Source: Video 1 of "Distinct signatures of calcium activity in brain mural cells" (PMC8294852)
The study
The authors use two-photon microscopy to film calcium in mural cells (smooth muscle cells and pericytes, which cover the outside of brain blood vessels) in the somatosensory cortex of adult mice, in vivo and in acute brain slices, and test how drugs and neuronal activity affect it.

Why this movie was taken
It is part of the basic description of each mural cell type without stimulation; this one shows smooth muscle cells (SMCs), ring-shaped cells around arteries and penetrating arterioles. The mouse is Pdgfrb-CreERT2;Rosa26<LSL-GCaMP6s>, given tamoxifen, and imaged through a cranial window; the text cites the movie for lightly anaesthetised animals (1.2% isoflurane). GCaMP6s (green, brighter when calcium rises) is in the mural cells; Texas Red Dextran (red) fills the blood plasma and so shows the vessel interior. Three panels, left to right: Merge, TxRed alone (grey), GCaMP6s alone (grey). Recorded at 11.84 Hz, played at 45 fps; the printed clock runs from 00:00 to 01:28, apparently min:s. Scale bar 5 µm. No drug or stimulus is mentioned.

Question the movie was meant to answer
What does calcium in SMCs do at rest, over time and from place to place along the vessel wall, and does the vessel's width change?

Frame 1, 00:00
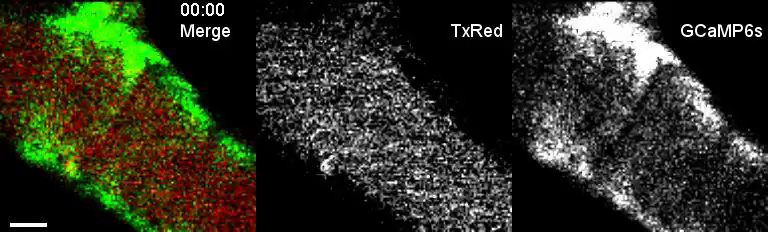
The vessel is a cortical artery or arteriole whose smooth muscle cells (SMCs) wrap the endothelial tube as side-by-side rings. In arterial SMCs generally, pressure depolarises the membrane and calcium enters through voltage-gated channels, with release from internal stores adding to it. Calcium–calmodulin then activates myosin light chain kinase, and the rings tighten. This sustained tone sets vessel width, and so blood flow; falling calcium lets the vessel widen. With no drug or stimulus mentioned, the movie asks whether resting SMCs hold calcium steady or fluctuate, whether neighbours act together, and whether width follows.

Now the lumen is open and perfused, about 17 µm across, filled by plasma dextran. GCaMP6s lines both walls, because the optical section cuts the rings at their sides, but unevenly: one stretch of wall is saturated and sends a wedge over the lumen, while the rest is patchy and dimmer. Dextran also fills a second, fainter channel just beyond the saturated stretch, so these mural cells probably surround the mouth of a branch, though a vessel merely passing there is possible. At branch mouths of mouse cortical penetrating arterioles, separate contractile mural cells can encircle the opening and often express their reporter more brightly than neighbours (PMC6971292). The wedge is probably part of such a cell or of an SMC curving around the tube, and the dark oblique line continuing from its tip may be a cell border. High calcium, strong expression or a thicker cell body could each brighten this stretch. A single frame cannot separate these, or show whether the vessel is constricted; changes over time will.

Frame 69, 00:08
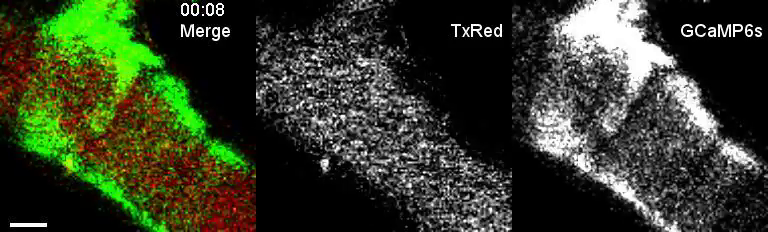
The resting SMCs do not hold calcium steady; it fluctuates within seconds, and vessel width follows. GCaMP6s dims along both walls by about 2 s, recovers by 5 s, dips between 6 and 7 s and is brightest at 8 s. Opposite walls change together, so the rings share much of this rhythm, perhaps because gap junctions spread depolarisation between SMCs, as in other arteries. The dextran-filled lumen is about 17 µm wide while GCaMP6s is low, shrinks after the 5 s rise to about 14 µm near 6 s, when calcium is already falling, then reopens and is narrow again by 8 s as both walls move inward. This fits vasomotion: calcium entry drives myosin, then calcium clearance lets pressure widen the tube. A focus shift or wall thickening could add to the brightening, but width trailing calcium by a fraction of a second favours contraction.

Calcium is not uniform, though: a band across the tube brightens up to a sharp oblique edge, supporting the idea of a cell border there. The saturated stretch stays bright even in the troughs, so strong expression or thickness probably contributes, and saturation hides its calcium swings.

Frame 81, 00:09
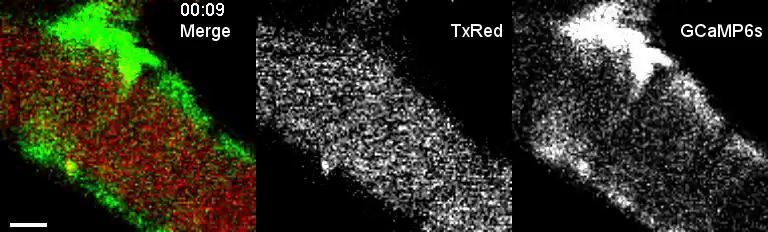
The SMCs now pass from the calcium peak into a relaxing phase, all within about a second and a half. GCaMP6s fades along both walls and in the band crossing the tube, but the plasma-filled lumen first tightens a little further, to about 13 µm near 9 s, and only then widens toward both sides, to about 15 µm. Probably less calcium is entering while pumps return it to stores or out of the cells. Myosin phosphatase can then outweigh the kinase, and pressure stretches the slackening rings about half a second behind the calcium. GCaMP6s itself releases calcium slowly, so the true fall may be earlier and faster than the signal shows.

The decline is shared. The thin wall stretches end dimmer and the broad patch opposite the saturated stretch ends brighter, more because the patch has a higher floor, probably from more cell in the section, than because it clearly falls later. The oblique edge nearly disappears with its band, so it largely marks a calcium difference between neighbouring territories. Even the saturated stretch shrinks at its margins, suggesting that its calcium falls too. A small spot beside the wall, bright in both channels, persists and stays put while the wall moves; it is probably autofluorescent material, perhaps in a perivascular cell, and argues against the whole field sliding.

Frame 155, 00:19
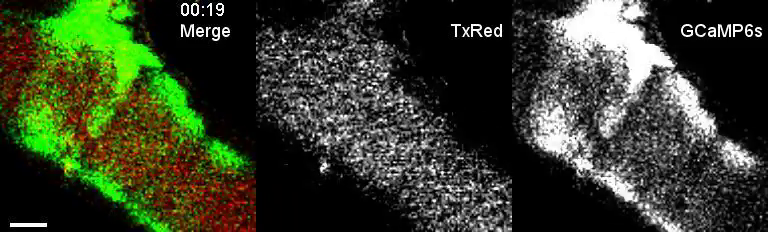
The SMCs repeat the calcium–tone cycle, but unevenly. GCaMP6s stays low with a wide lumen, about 17 µm, near 11 s, rises only modestly between 13 and 14 s and falls again by 15 s. Even this modest rise tightens the rings: the plasma column narrows to about 15 µm by 14 s and reopens. Between 17 and 19 s calcium climbs steeply along both walls as the column narrows further, to below 14 µm. The rhythm is thus irregular in strength, and the larger calcium rise gives the larger constriction, perhaps because calcium entry and store release recruit different numbers of cells, or more calcium per cell, on each cycle.

The strong rise also separates the rings. One wall resolves into bright blocks with dim gaps, probably neighbouring SMCs cut in cross-section. Across the tube, a finger-like band lights up against the same oblique edge and ends partway. Its faint appearance at 14 s in the same place suggests that calcium is rising in an existing part of an SMC, not that a process is growing. This strengthens the cell-border reading, though a local calcium domain within one cell remains possible.

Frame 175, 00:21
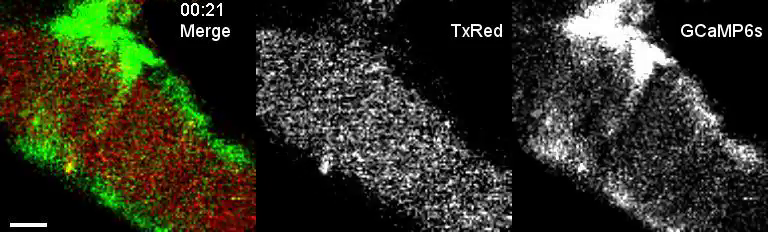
The SMCs hold their contraction briefly, then relax. GCaMP6s stays high along both walls through most of second 19, and the block beside the saturated stretch fills in further. It then fades within about a second on both sides, leaving thin, grainy walls by 21 s. The dextran column is narrowest, about 11.5 µm, just after 20 s, when GCaMP6s is already dimming, and widens clearly only by 21 s. A short lag like this would fit muscle mechanics: after calcium falls, myosin must be dephosphorylated and crossbridges must let go before pressure can stretch the rings. The slow GCaMP6s sensor would, if anything, hide part of the delay.

The finger-like band dims in place, its end still faintly visible late in the fall, rather than shortening back toward the wall. This supports a calcium change inside an existing part of an SMC. The broad patch opposite the saturated stretch again stays brighter than the thin wall beside it, but both fall together, so the difference is more likely extra cell or reporter in the section than slower clearance.

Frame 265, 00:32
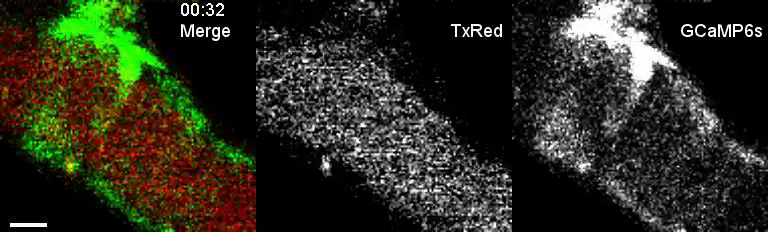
The SMCs go through a weak calcium rise, a deep trough and then a strong contraction that is already letting go. GCaMP6s brightens modestly at 23 s, with only a slight narrowing, fades by 25 s and reaches its lowest level so far near 28 s, with the lumen at its widest, about 17.5 µm. At 30 s both walls and the finger-like band are brightening while the plasma column has only begun to narrow. Calcium peaks near 31 s, and the column is tightest, about 13 µm, near 32 s. The strongest peaks seen, near 8, 20 and 31 s, are about 11–12 s apart, but weaker rises fall between them. Arterioles in mouse brain similarly show power near 0.1 Hz and a mean of about 0.15 cycles per second (PMC10942987). The long quiet phase may let stores refill or channels recover, so more calcium enters the cytosol next time.

By the end of second 32 GCaMP6s has dimmed but the lumen is still narrow, with its edge clear of the persistent wall spot. This supports the lag between calcium clearance and relaxation.

The saturated stretch shrinks to a thin rim and compact core in the trough, so its calcium clearly cycles too; the core is probably a thicker or strongly expressing cell region.

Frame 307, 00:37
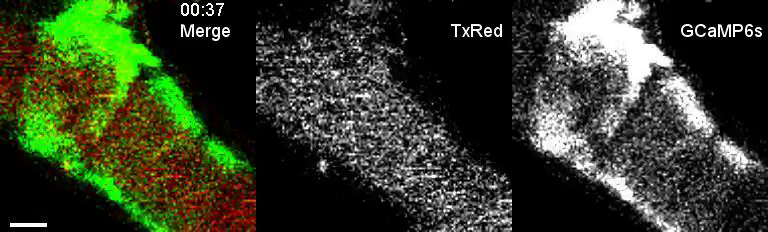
The SMCs finish relaxing, then contract strongly again after only a short rest. GCaMP6s keeps fading through 33 s to a low at 34 s, and the plasma column widens back to the persistent wall spot, reaching about 17 µm. Calcium then rises modestly to a plateau through 35–36 s and steeply within second 37, saturating blocks on both walls. Slow depolarisation may first open a few calcium channels, then reach a range where many more open, perhaps with store release adding to it.

The rings tighten in the same two steps: the column eases to about 15.5 µm during the plateau, then narrows faster, to below 14 µm, as calcium climbs steeply. The plateau is therefore already enough to raise tone. Width follows calcium at each step, supporting calcium as the driver of contraction rather than a result of it.

This strong rise comes only about 7 s after the last peak, so the rhythm is less regular than the 11 s spacing suggested, and a long quiet phase is not required for a large response. The finger-like band relights against the same oblique edge, again fitting a fixed part of an SMC.

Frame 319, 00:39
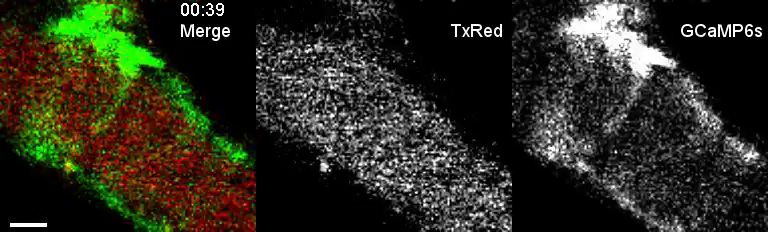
The SMCs keep this contraction only briefly, then clear calcium and relax within about 1.5 s. GCaMP6s is still high early in second 38, when the finger-like band is at its fullest, then falls along both walls together. The plasma column reaches its tightest, about 12.3 µm, late in second 38, when roughly a third of the calcium signal has already gone, and widens only toward 39 s, as the walls move outward. This again supports calcium clearance leading relaxation, probably because myosin dephosphorylation takes time.

In the block next to the saturated stretch, the two ends lose signal at nearly the same time, but the far end settles at a brighter level. The difference is probably thickness, reporter amount or resting calcium rather than the speed of calcium removal.

The finger-like band fades in place to a thin line along the oblique edge. The line probably follows the margin of an SMC, where some calcium or more reporter remains, which fits the cell-border reading.

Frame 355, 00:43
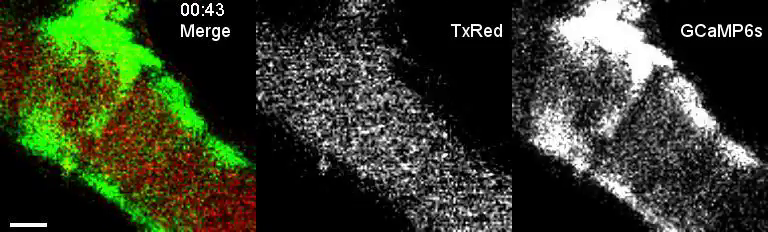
The SMCs complete their relaxation, rest for about 2 s, then begin another contraction. GCaMP6s falls to a low near 41 s, with a wide plasma column, and is still low at 42 s. Within second 43 it climbs on both walls together, and the column is clearly narrow by the end of that rise. This upswing comes about 6 s after the last strong one, so the rhythm is now faster than at the start. Perhaps the SMCs return to their depolarisation threshold sooner, though the movie cannot show why.

The line along the oblique edge all but vanishes in the trough, apart from a stub at the wedge tip. This corrects the last note: the line was mostly lingering calcium, not extra reporter. When the finger-like band returns, its far end is brighter than the thin part next to the wedge. Calcium therefore does not visibly spread outward from the saturated stretch; more likely it rises locally in an existing part of an SMC, or that end lies better in focus.

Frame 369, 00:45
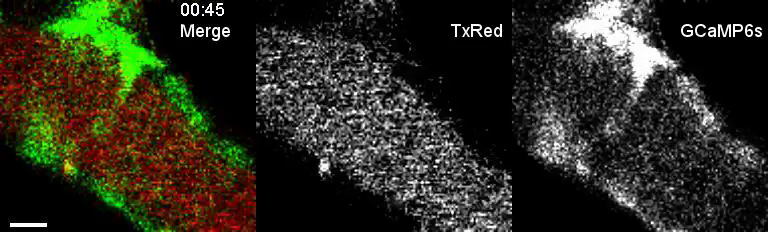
The SMCs top out briefly near 44 s, then clear calcium and relax within about a second. GCaMP6s is high along both walls and in the finger-like band early in second 44, then fades together on both sides, so the calcium decline is shared among the rings. The plasma column is still tightening, to about 13.4 µm, as the fade begins. It widens clearly only late in second 45, when its edge again reaches the wall spot, another case of relaxation lagging calcium clearance. The walls remain grainy rather than dark, so calcium has probably not reached its trough.

The finger-like band dims along its whole length, leaving a stub at the wedge and a faint patch at its far end. Its middle disappears soonest because it was dimmest, not because it clearly falls earlier, so the band fades in place and its ends probably hold more cell or reporter in the section.

The wall spot looks dimmer during contraction and brighter now, partly because the dextran column beside it withdraws and returns. Its brightness is therefore weak evidence about focus, although its position holds still.

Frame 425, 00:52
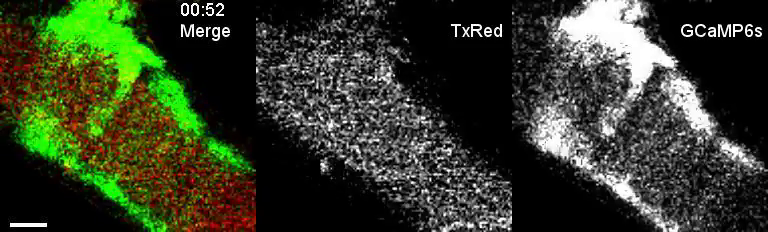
The SMCs finish relaxing, stay at fairly low calcium for about 5 s, then contract strongly again. GCaMP6s sinks to a low near 48 s, with thin, grainy walls and a plasma column about 17 µm wide. A small rise shared by both walls near 49–50 s is followed by slight narrowing, to just under 16 µm, so even a minor calcium rise nudges tone. Calcium falls back by 51 s, then climbs steeply within about a second on both walls. By 52 s the column is narrow and its edge stands clear of the wall spot. One reading is that the membrane drifts toward a threshold where many voltage-gated calcium channels open, with the small rise a failed attempt, though voltage is not measured here. This upswing comes about 9 s after the last strong one, so the rhythm varies rather than continuing to speed up, as I had suggested.

In the block beside the saturated stretch, the far end stays brighter through the rest, as expected if it contains more cell or reporter. The finger-like band relights in the same place, its far end again brighter than its middle.

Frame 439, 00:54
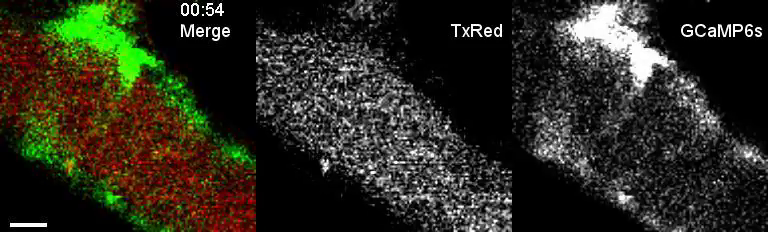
The SMCs hold this contraction for only a fraction of a second, then clear calcium and partly relax by 54 s. GCaMP6s stays high while second 52 lasts, with the finger-like band complete, then falls on both walls together through seconds 53 and 54. The plasma column is at its tightest, about 12 µm, when the walls have already lost about half of their signal change. It nears the spot again only by 54 s, as both walls move outward, and is then about 15 µm, still short of the 17 µm it had at rest. Calcium removal again leads relaxation, probably because myosin must be dephosphorylated before pressure can stretch the rings.

The end state repeats the same local pattern: the finger-like band stays visible at its far end after its middle is lost, and the block beside the saturated stretch is brightest at its far end. Such repeatability points to fixed differences in cell thickness, reporter or resting calcium. On the opposite thin wall, the continuous signal breaks up, leaving one compact bright patch, perhaps a thicker SMC region or one still holding calcium.

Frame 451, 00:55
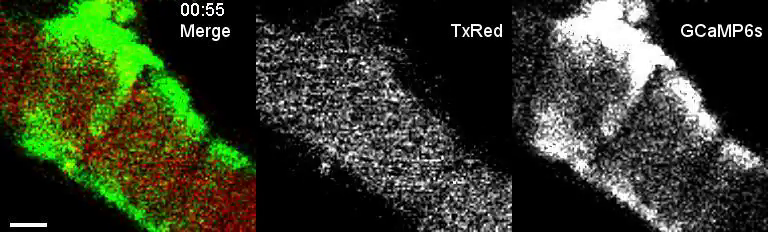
The SMCs begin another calcium rise before they have fully relaxed, only about 3 s after the last upswing and without the deep, quiet trough seen near 48 s. GCaMP6s climbs over roughly a second on both walls at nearly the same time, and along the thin wall the lone bright patch merges into a continuous line. The plasma column has regained only about 15 µm when the rise starts, and is about 14 µm by late in second 55, so tightening is probably still catching up with calcium. The new contraction thus builds on tone left from the last one.

Such a short gap, like the early 5 and 8 s peaks, weakens the idea that a slow drift through a long rest sets the timing. Membranes that stay partly depolarised, or stores that release again early, could restart the cycle sooner.

The finger-like band shows a faint patch at its far end about when its middle fills in, too close in time to order them. This gives no sign of calcium spreading outward from the saturated stretch, but it does not rule out a fast spread.

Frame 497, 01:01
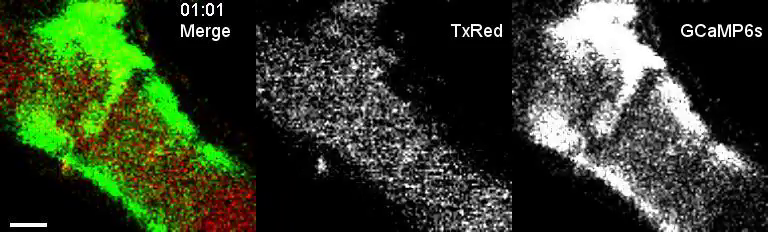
The SMCs finish a second strong contraction, relax partly, then contract still harder. Calcium peaks at 56 s about as high as at 52 s, and as GCaMP6s fades the plasma column tightens to about 13 µm, clear of the wall spot, so tightening was indeed still catching up with calcium. By 57–58 s the walls have dimmed and the column has reopened to about 16 µm, but calcium holds well above its earlier troughs and the vessel does not regain its full width. From this raised floor GCaMP6s climbs over about 2 s to the strongest signal since 19–20 s, and by 61 s the column is below 12 µm. The larger calcium rise accompanies the tighter vessel, as expected if more calcium activates more myosin.

This upswing comes about 5 s after the last. The cells may stay partly depolarised between cycles, or clear calcium incompletely. The finger-like band relights with its far end slightly ahead of its middle; since the middle brightens as the vessel narrows, the wall coming closer to the optical section may explain part of that order.

The wall spot remains visible in the contracted vessel at 56 and 61 s, outside the retreating column, so it is not part of the contracting rings.

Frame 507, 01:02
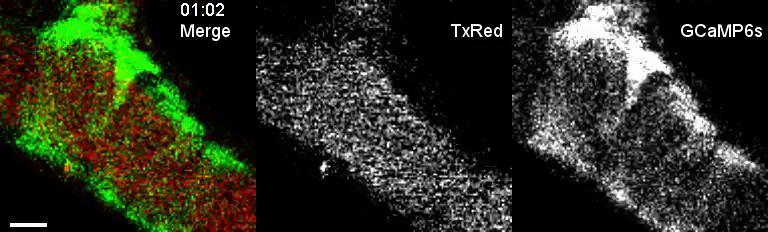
The SMCs reach their tightest state so far, then start to clear calcium and let go. GCaMP6s stays high until the clock reaches 62 s, and at that moment the plasma column narrows to about 11 µm, more than a third below its widest. Calcium then falls along both walls within a second. The column has begun to widen by the end but is still only about 13 µm, its edge clear of the wall spot, so relaxation again trails calcium removal. This fits a delay for myosin dephosphorylation. The walls remain grainy, so the trough probably lies ahead.

The faint GCaMP6s haze over the lumen dims with the walls. It probably comes from the parts of the rings above and below the section, suggesting that calcium falls around the whole circumference.

The finger-like band dims in place, leaving its wedge end brightest and a faint far end. The saturated stretch shrinks toward two cores joined by a narrower neck, perhaps the two sides of the probable branch mouth, or two thick regions of one cell.

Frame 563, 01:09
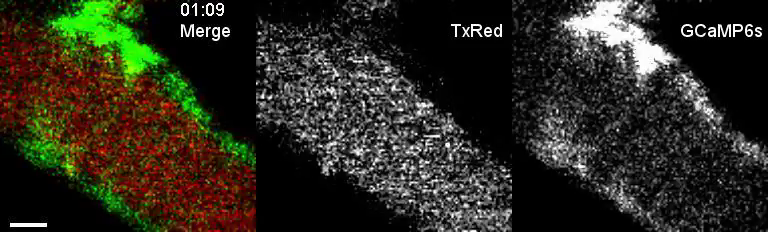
The SMCs relax only partly, then run one more contraction and relax again. Between 63 and 65 s calcium stops falling and holds at a raised plateau on both walls, while the plasma column widens slowly, reaching the wall spot at about 16 µm rather than its full 17 µm. The sustained calcium probably keeps some myosin phosphorylated and so keeps residual tone. GCaMP6s rises again by 66 s, about 5 s after the last upswing, and the finger-like band relights. At about 67 s the walls have begun to dim while the column is at its narrowest, just under 14 µm; it is back to about 16 µm by 69 s. Tension thus trails calcium in both directions, as expected if myosin phosphorylation and dephosphorylation take time.

Calcium drops below the plateau after this contraction. The walls, including the block beside the saturated stretch, brighten slightly again at 68 s, and the vessel stops widening for about a second without clearly narrowing. This may be a small calcium rise just strong enough to hold tone, although a wall shifting in the section could also change its brightness.

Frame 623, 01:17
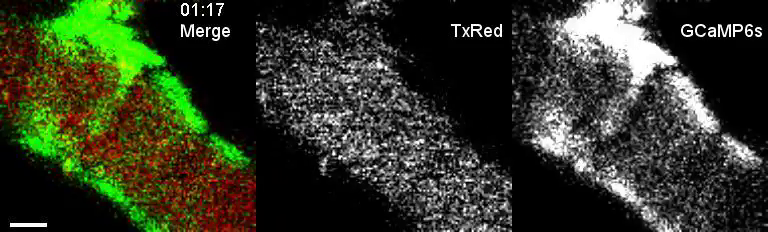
The SMCs go through their longest, deepest quiet phase in some time, then contract strongly. GCaMP6s sinks slowly rather than abruptly, reaching a low near 74 s that is about as deep as at 28 s, when the saturated stretch has thinned again toward two cores. The plasma column widens slowly alongside it, from about 16 to 17.5 µm. Residual calcium at the start of this phase was therefore probably still sustaining a little tone, which the rings give up gradually as it clears. The block beside the saturated stretch fades along with the rest, so its earlier brightness at low tone partly reflected calcium, not just cell thickness.

GCaMP6s edges up by 76 s with the vessel still wide, then both walls and the finger-like band light up within about a second, and the column narrows clear of the spot by 77 s. The slow start and steep finish again fit threshold recruitment of calcium channels. This upswing follows the last by about 11 s, matching the initial spacing of the strongest peaks, so vasomotion remains irregular.

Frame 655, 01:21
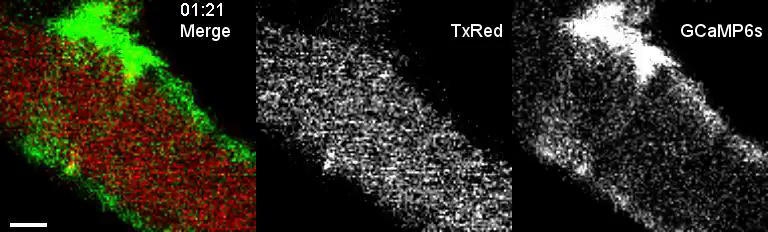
The SMCs hold this contraction for about a second, then clear calcium and relax by 81 s. Early in second 78 the GCaMP6s signal is still high, with the finger-like band complete and the plasma column well clear of the wall spot. Calcium then falls on both walls, yet the column keeps tightening, to below 12 µm late in second 78. At 79 s, when the walls are already markedly dim, it still stands clear of the spot. It regains the spot by about 80 s as the walls move outward, and is near 16 µm at 81 s. This is one of the clearest lags so far: most of the calcium signal is gone before the rings slacken, as expected if myosin dephosphorylation and crossbridge release set the pace of widening.

The block beside the saturated stretch again ends brighter at its far end, its two ends fading almost together. The finger-like band thins to a continuous line along the oblique edge before retreating to the wedge stub, so its fading pattern varies while that edge stays fixed.

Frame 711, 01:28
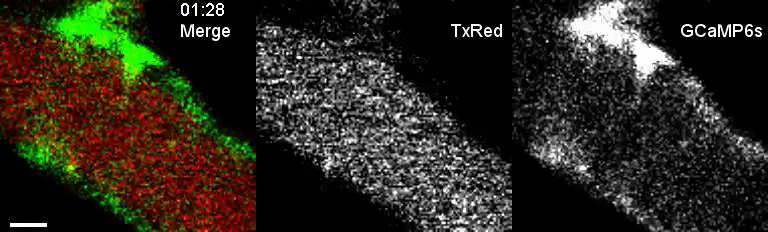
The SMCs contract modestly once more, then end the movie relaxed. GCaMP6s rises on both walls and in the finger-like band by 82 s, about 5 s after the last upswing. By 83 s calcium is already falling, yet the plasma column is at its narrowest, about 13 µm; it has largely widened again by 84–85 s, so tension again trails calcium. At 85 s both walls and the far end of the finger-like band brighten slightly, and the widening pauses for about a second. Such a shared change makes a shifting wall less likely and favours a small calcium rise just strong enough to delay relaxation. By 88 s calcium is low and the vessel wide, about 16.5 µm.

With no stimulus mentioned, resting SMCs thus show irregular calcium oscillations, roughly 3–11 s apart, shared almost in step between walls but locally uneven in brightness. Vessel width follows them about half a second later, and more strongly the larger they are. Shared depolarisation could coordinate the rings, but the movie cannot separate that from neural or blood-pressure influences.

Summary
Smooth muscle cells (SMCs) ring the vessel and set its width. In arterial SMCs generally, calcium entry and store release activate myosin through calmodulin and its kinase; when calcium falls, myosin phosphatase lets pressure widen the tube. Here, resting SMCs cycle repeatedly between these states. GCaMP6s peaks strongly on both walls near 8, 20, 31, 38, 44, 53, 56, 61 and 77–78 s, with smaller peaks near 5, 14, 23, 66 and 82 s. The plasma column swings between about 17.5 and 11 µm, narrowing after each of these rises and widening again after calcium falls. Rest is uneven: calcium is deepest near 28 and 74 s, but between about 54 and 66 s cycles restart before the vessel regains full width, and calcium holds a raised floor after 57 s. By 88 s calcium is low and the vessel wide. Vasomotion is the likely process, perhaps coordinated by gap junctions.

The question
The movie answers the question clearly for this segment: resting SMC calcium oscillates irregularly, with rises about 3–11 s apart, averaging about 6 s. This is close to the mean of about 0.15 cycles per second reported for mouse brain arterioles (PMC10942987). Opposite walls rise and fall together; blocks of wall and the finger-like band differ in brightness more than in timing. One stretch, probably at the mouth of a branch, is far brighter than the rest but cycles too. Vessel width does change, by up to about a third or more: it is narrowest near 20, 62 and 78 s and widest near 28 and 75 s. Narrowing follows calcium by about half a second, which supports calcium as the driver. The answer is partial on cause and spread: this is one vessel in one plane under apparent light anaesthesia, cell borders are unlabelled, and saturation hides some swings.

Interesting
1. Calcium clears before the vessel widens: GCaMP6s is already dim late in second 32 and at 79 s while the lumen is narrow, and it is typically falling when the vessel is tightest. In ear arterioles of conscious mice, calcium likewise peaks about 0.3 s before the fastest constriction (PMC4188025). Myosin dephosphorylation and wall mechanics may set the pace. I am confident of the lag, less of its cause. Measure calcium–diameter delays with a faster sensor, with and without phosphatase inhibition.

2. The finger-like band relights repeatedly against one fixed oblique edge, in step with the walls. Its far end leads visibly only in slow, large rises (61 s), and its middle brightens partly as the vessel narrows, so wall movement toward the section could create that order. Confidence is moderate for a fixed part of a cell, low for its own calcium timing or a cell border. Sparse or membrane labelling with fast volume imaging would test this.

3. Tone looks graded rather than all-or-none: larger calcium peaks give narrower lumens, small rises near 23 and 50 s narrow the vessel slightly, those at 68 and 85 s only pause its widening, and the slow calcium decline to 74 s comes with slow widening. Confidence is moderate, since wall movement and saturation affect brightness. A calcium-independent reference label in the SMCs, or graded optical stimulation of them with diameter tracking, would test this.

